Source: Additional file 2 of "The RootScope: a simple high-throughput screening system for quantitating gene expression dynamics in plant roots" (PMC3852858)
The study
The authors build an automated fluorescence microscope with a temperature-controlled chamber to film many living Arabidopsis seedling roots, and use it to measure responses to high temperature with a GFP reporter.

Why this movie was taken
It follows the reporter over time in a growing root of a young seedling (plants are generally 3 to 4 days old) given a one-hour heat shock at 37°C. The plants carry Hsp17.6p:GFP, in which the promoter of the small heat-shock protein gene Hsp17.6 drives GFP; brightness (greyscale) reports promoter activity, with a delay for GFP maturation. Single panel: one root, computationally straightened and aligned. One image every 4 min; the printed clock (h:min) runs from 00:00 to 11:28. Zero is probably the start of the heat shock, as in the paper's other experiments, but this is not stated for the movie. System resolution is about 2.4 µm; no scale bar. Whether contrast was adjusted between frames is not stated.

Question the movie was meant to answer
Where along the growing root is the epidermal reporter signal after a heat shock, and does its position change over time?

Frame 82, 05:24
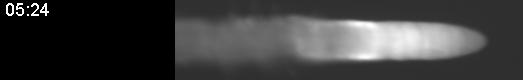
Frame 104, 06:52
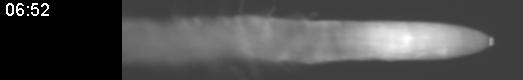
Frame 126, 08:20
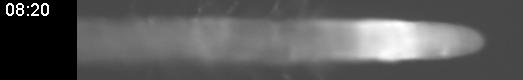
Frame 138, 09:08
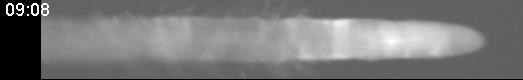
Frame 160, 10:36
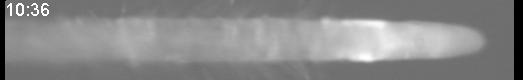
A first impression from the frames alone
The reporter peak jumps tipward three times at about three-hour spacing, each time with a slower apparent advance. Seen: bright flanks or a cross-band appear tipward of the previous bright edge near 04:30, 07:40 and 10:20, against the direction of tissue flow. Each excess fades within about an hour. In the first two, older tissue blurs and the advance stalls and then rushes; the third shows no clear blur. Inference: a recurring tilt or roll of the tip (nutation) explains the first two best. Established knowledge: Arabidopsis root tips also have recurrent programmes on a scale of hours, including oscillating gene expression behind the meristem, so a developmental rhythm is not excluded, especially for the third. Three events cannot prove a period.

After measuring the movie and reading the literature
One of three reporter sweeps matches tip tilt
A glowing band in this heat-shocked root sweeps toward the tip and back three times, as the authors already reported, and in one of the three sweeps landmarks in the root tip clearly bunch up and spread out again, as if the tip tilted out of the picture, so that sweep need not mean that the gene was switched on again.

What could not be tested comes first. There is no depth record, no second reporter and no unheated root, so the cause of the bright band is inferred. The direct test of tilt, shortening of the tip, was clear in only 1 of 3 sweeps, and in 0 of 2 sweeps of the second root.

After a one-hour heat shock this root glows with GFP made by a heat-shock promoter. The first reader saw the bright edge leap tipward three times, and 3 of 3 are measurable, turning near 04:48, 08:08 and 10:44. The intervals, 3 h 20 min and 2 h 36 min, are too few for a rhythm. Display rescaling exaggerates the contrast but does not create the sweeps. The apparent advance slows clearly in two events and not clearly in the third.

The sweeps are not new. The paper reports them in 15 roots with a 3.9 h period, cites this movie, and plots the same excursions in Figure 7A. It reads them as gene expression. I found no mention there of what the tissue does meanwhile.

In the second sweep, meristem landmarks move toward the tip and back within about an hour, shortening the tip by 14-22%. In windows largely clear of the bright front, both the shortening and the return exceed everything in quiet stretches. The root does not widen to match. A tip pitching out of the image plane fits best, and would explain why lengthening seems to halt and then rush. Older tissue blurs in the first two sweeps. In the first, only the return is unusual, in 2 of 3 windows; in the third, neither clean window shows anything.

The brightness is hard to explain as new protein. Tracked cells gain 47%, 40% and 26% in the three sweeps and lose it within about an hour. In the second, the edge crosses cells in both directions at 2.2 px/min. Yet tilt alone would add only about 20%, so a further local optical effect, such as a liquid edge, is needed and untested.

A second root in an unaligned movie shows two sweeps with slowed advance, and an absolute rise and fall in the second. Its tip shortens no more than it does outside a sweep, though it re-expands strongly after the second.

I hold tilt in the second sweep at about 80%, but an optical origin for all three bands at only about 45%. Nutation, hold-and-release on agar (modelled in PMC9187721), and a promoter contribution remain open.

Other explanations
1. Promoter or root-clock wave (the paper's reading). For: recurs in the paper's n=15; event 3 and the second root have no clear shortening. Against: tracked cells gain 26-47% briefly and lose it within about an hour, quick for EGFP maturation and turnover (established knowledge; not tested here). About 25% as main cause overall, highest for event 3.
2. True growth pause that stops dilution of GFP. For: tip advance slows in 2 of 3 events here and in both excursions of the second root. Against: a pause cannot bring meristem landmarks together in event 2, and the rise in event 1 is too quick. About 15%.
3. Axial compression against agar, then slip. For: catch-up rush. Against: no matching widening. About 10%.
4. Display scaling or alignment alone. Against: survives background normalisation, and occurs with slowing in the unaligned movie. About 5%; scaling does exaggerate the darkening of older tissue.
5. Refocus: the one-frame step at 68-69 fits one; cannot shorten the tip by 18%. Contributory.
Nutation or roll, the first reader's wording, is not shown: only pitch in event 2 has evidence, and hold-and-release on agar would look the same.

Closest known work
Nearest: PMC3852858 (source, opened): same movie, same sweeps, read as gene expression. Left as new: the reversible shortening of the tip in one sweep and the doubt it casts on that reading.
PMC9187721 (opened, passages): models Arabidopsis roots on agar with tip held by friction, buckling, then slip; describes earlier work in which the tip indents the gel. Same: recurrent hold and release. Differs: in-plane waving, no reporter, no pitch, much faster slip.
PMC10983651 (opened, passages): maize roots in hydroponics, tip movement periods of about 4.5 h and 1 h. Differs: species, medium, no reporter.
PMC9012957 (opened, passages): same reporter approach in hsfa1d mutants; no passage about waves found.
PMC9161171 (abstract only): root clock review, the developmental rival.
PMC5066484 (abstract only): poplar roots change elongation and bend under axial force.
I found no paper re-testing these waves.

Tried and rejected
Duplicate frames: none. Raw intensity rejected as a measure because of frame rescaling. A tip-wide rise at fixed position (440-470 px) largely vanishes in tracked tissue. Apparent 14% swelling by half-maximum width shrinks to about 2% by edge gradient at x=410. Length-scale windows crossed by the bright front can be biased, so were replaced by largely front-free ones; this removed clear contraction in event 1 and left none in event 3. An earlier claim that the second root shortens about 7% rested on weak tracks and is withdrawn after a check. Mid-row event-3 tracks seeded at 410-440 follow a moving dark mark and were not used. Left-edge tracking ends near frame 162. First script failed on an import.

